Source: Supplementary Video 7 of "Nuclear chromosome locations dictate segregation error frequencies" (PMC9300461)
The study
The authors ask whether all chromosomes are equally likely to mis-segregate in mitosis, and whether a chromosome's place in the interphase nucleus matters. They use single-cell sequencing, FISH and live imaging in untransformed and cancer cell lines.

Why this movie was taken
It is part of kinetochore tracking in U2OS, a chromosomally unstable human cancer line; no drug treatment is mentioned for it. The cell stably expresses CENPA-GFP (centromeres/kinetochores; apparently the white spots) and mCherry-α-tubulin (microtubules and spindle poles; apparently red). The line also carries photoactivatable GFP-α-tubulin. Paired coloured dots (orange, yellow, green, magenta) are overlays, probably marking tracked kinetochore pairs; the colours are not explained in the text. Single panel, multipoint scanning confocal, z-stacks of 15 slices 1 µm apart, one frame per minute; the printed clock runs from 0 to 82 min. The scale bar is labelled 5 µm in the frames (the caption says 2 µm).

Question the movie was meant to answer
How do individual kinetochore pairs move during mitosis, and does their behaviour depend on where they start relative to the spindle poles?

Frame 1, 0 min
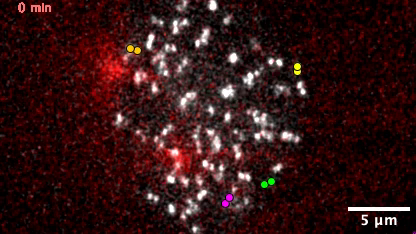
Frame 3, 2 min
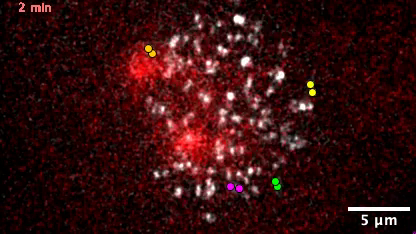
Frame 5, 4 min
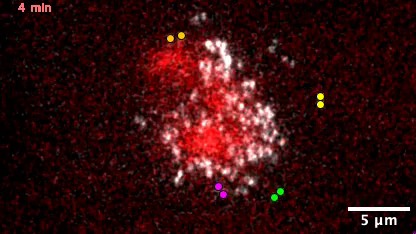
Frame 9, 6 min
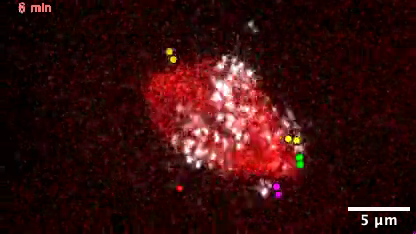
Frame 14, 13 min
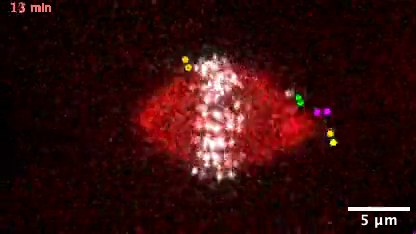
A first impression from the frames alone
A moving pole may create its own polar chromosomes by travelling into outlying pairs. Seen: from about 4 to 7 min this pole crosses the kinetochore mass, moving roughly 4 µm toward the side where yellow, green and magenta lie. Yellow moves a similar distance toward it. By 11-13 min three of four tracked pairs and an unmarked pair crowd around this one pole, while the other pole keeps only orange. Inference: these pairs became polar because the pole's path ended among them, not because they began closest to a pole. Yellow began over 10 µm from either pole, yet became polar. The final spindle axis relative to the starting position may therefore predict trouble better than the initial pole distance. Limits: one cell, hand-chosen pairs, projected distances.

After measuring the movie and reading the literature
A moving spindle pole reaches outlying chromosomes
In one cancer cell a spindle pole swept across the chromosome mass and ended beside three tracked outlying chromosomes, but two of those three already lay behind that pole at the start, the third cannot be placed either way, and part of the sweep may be a tilted spindle levelling.

The test the claim most needs came out against it, and the next could not be run. No pair is shown to have been non-polar and then made polar, and the movie is a projection, so levelling cannot be excluded.

What is seen, in one cell: both poles start on one side of the nucleus, about 9 µm apart. The lower pole crosses the kinetochore mass, moving 4.9 µm between 3 and 7 min and about 9 µm by 13 min, while the axis turns by about 50°. Drift and pole-picking error are too small to explain it. Three of four marked pairs, and an unmarked one, end by this pole. For all three, most net approach over 13 min is pole motion, though between 3 and 6 min yellow and green closed more by their own motion.

The first reader argued from distance. Yellow did start farthest of about 64 spots from its nearer pole. The paper instead asks whether a chromosome lies behind the plane through a pole. By that test green and magenta, 2 of 3, were already well behind the lower pole even with pole error allowed. Yellow's side cannot be told: -0.3 µm, range -3.6 to 3.0.

Nor does a pole's arrival predict trouble here. Nine, 14 and 28 untracked spots began as near to its final place as yellow, green and magenta; at 13 min only about one to four stand off the plate on that side at the stricter thresholds. I did not follow them one by one. The crowding at one pole has a plain basis: about 26 spots lay behind the lower pole and four behind the upper. But most of those 26 aligned too, so starting place is not sufficient either.

Levelling may contribute. From 4 to 13 min a round ring becomes an edge-on plate and projected pole distance rises from 7.2 to 11.2 µm. Plate formation and true elongation would look alike. Why the pole moved is untested.

The source paper shows this cell (Fig. 3i) and plots polar origin (Fig. 3j), but I found no use of pole path or final axis. The nearest paper opened, a review, already says that poorly separated centrosomes leave more polar chromosomes. Another cancels pole motion and credits elongation with moving chromosomes out of the polar region. The key elongation study could not be opened. What is left as new is a one-cell description. A fair test would take 3D stacks and ask whether kinetochores in front of both planes at breakdown are later passed by a pole.

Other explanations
1. Levelling of a tilted spindle as the main cause: about 20%, and likely as a contributor. For: from frame 5 to 14 the kinetochore mass goes from a round ring to an edge-on plate (axial/perpendicular spread 1.32 to 0.35) while projected pole distance grows from 7.2 to 11.2 µm. Against: plate formation also narrows the mass, and B moves 7.7 µm relative to the mass with a turn of over 50° in the image plane. The z-stack needed to decide is not in the movie.
2. Starting place behind the pole is enough, pole motion incidental (the paper's reading): about 20%. Fits green and magenta (97th and 94th percentile of spots). Yellow and orange are undecided. Against: about 26 spots started behind B and most reached the plate by 13 min.
3. Kinetochores drawn to a nearly fixed pole: about 10%. Fits yellow and green in frames 4-7; fails over 0-13 min for all three.
Applies to all: the pairs were marked by the authors because they stayed unaligned, so three of four at one pole has little statistical weight.
Drift or tracking error: rejected.

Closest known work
PMC9101661 (nearest; opened, passages): review. Incompletely separated centrosomes raise the share of peripheral polar chromosomes at breakdown, giving late alignment; tumour lines often separate poles after breakdown. Same geometry; scored at breakdown, not at the pole's later position.
PMC13258745 (opened, passages): U2OS polar kinetochores in 3D with pole rotation and shift cancelled out; cites elongation as pivoting polar kinetochores OUT of the polar region. Opposite direction; entry by pole travel not described in the passages.
Koprivec et al. (PMC12996568; could not be opened; known only through): elongation-driven pivoting rescues polar chromosomes. May contain the transition in question; not checked.
PMC10791920 (opened, passages): centrosome position at breakdown in RPE1 and cancer lines including U2OS; no fate of single polar chromosomes seen.
PMC3509025 (opened, passages): incomplete pole separation leads to wrong attachments and lagging chromosomes.
PMC3268720 (could not be opened).
Left as new: only a description, in one cell, that the pole did most of the net approach to three outlying pairs.

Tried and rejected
Final pole position as a better predictor than start: distance percentiles 14 (yellow), 22 (green), 44 (magenta); starting plane 58, 97, 94; final-axis position 97, 91, 72. Neither wins for all three; n = 3 chosen pairs, no ranking claimed. Untracked spots as near to the final pole as the tracked pairs: 9, 14 and 28 of 64, few of them off the plate at 13 min: against the idea. Drift and pole-picking error as the cause of pole travel: rejected. Videos 5 and 6 as controls: poles not usable. The unmarked pair could not be traced back to 0 min. My first draft gave yellow as 'on the plane' without an error; the error test shows its side is unknown. Projection, merged spots and a nucleus cut at the top and bottom of frame 1 limit all counts.

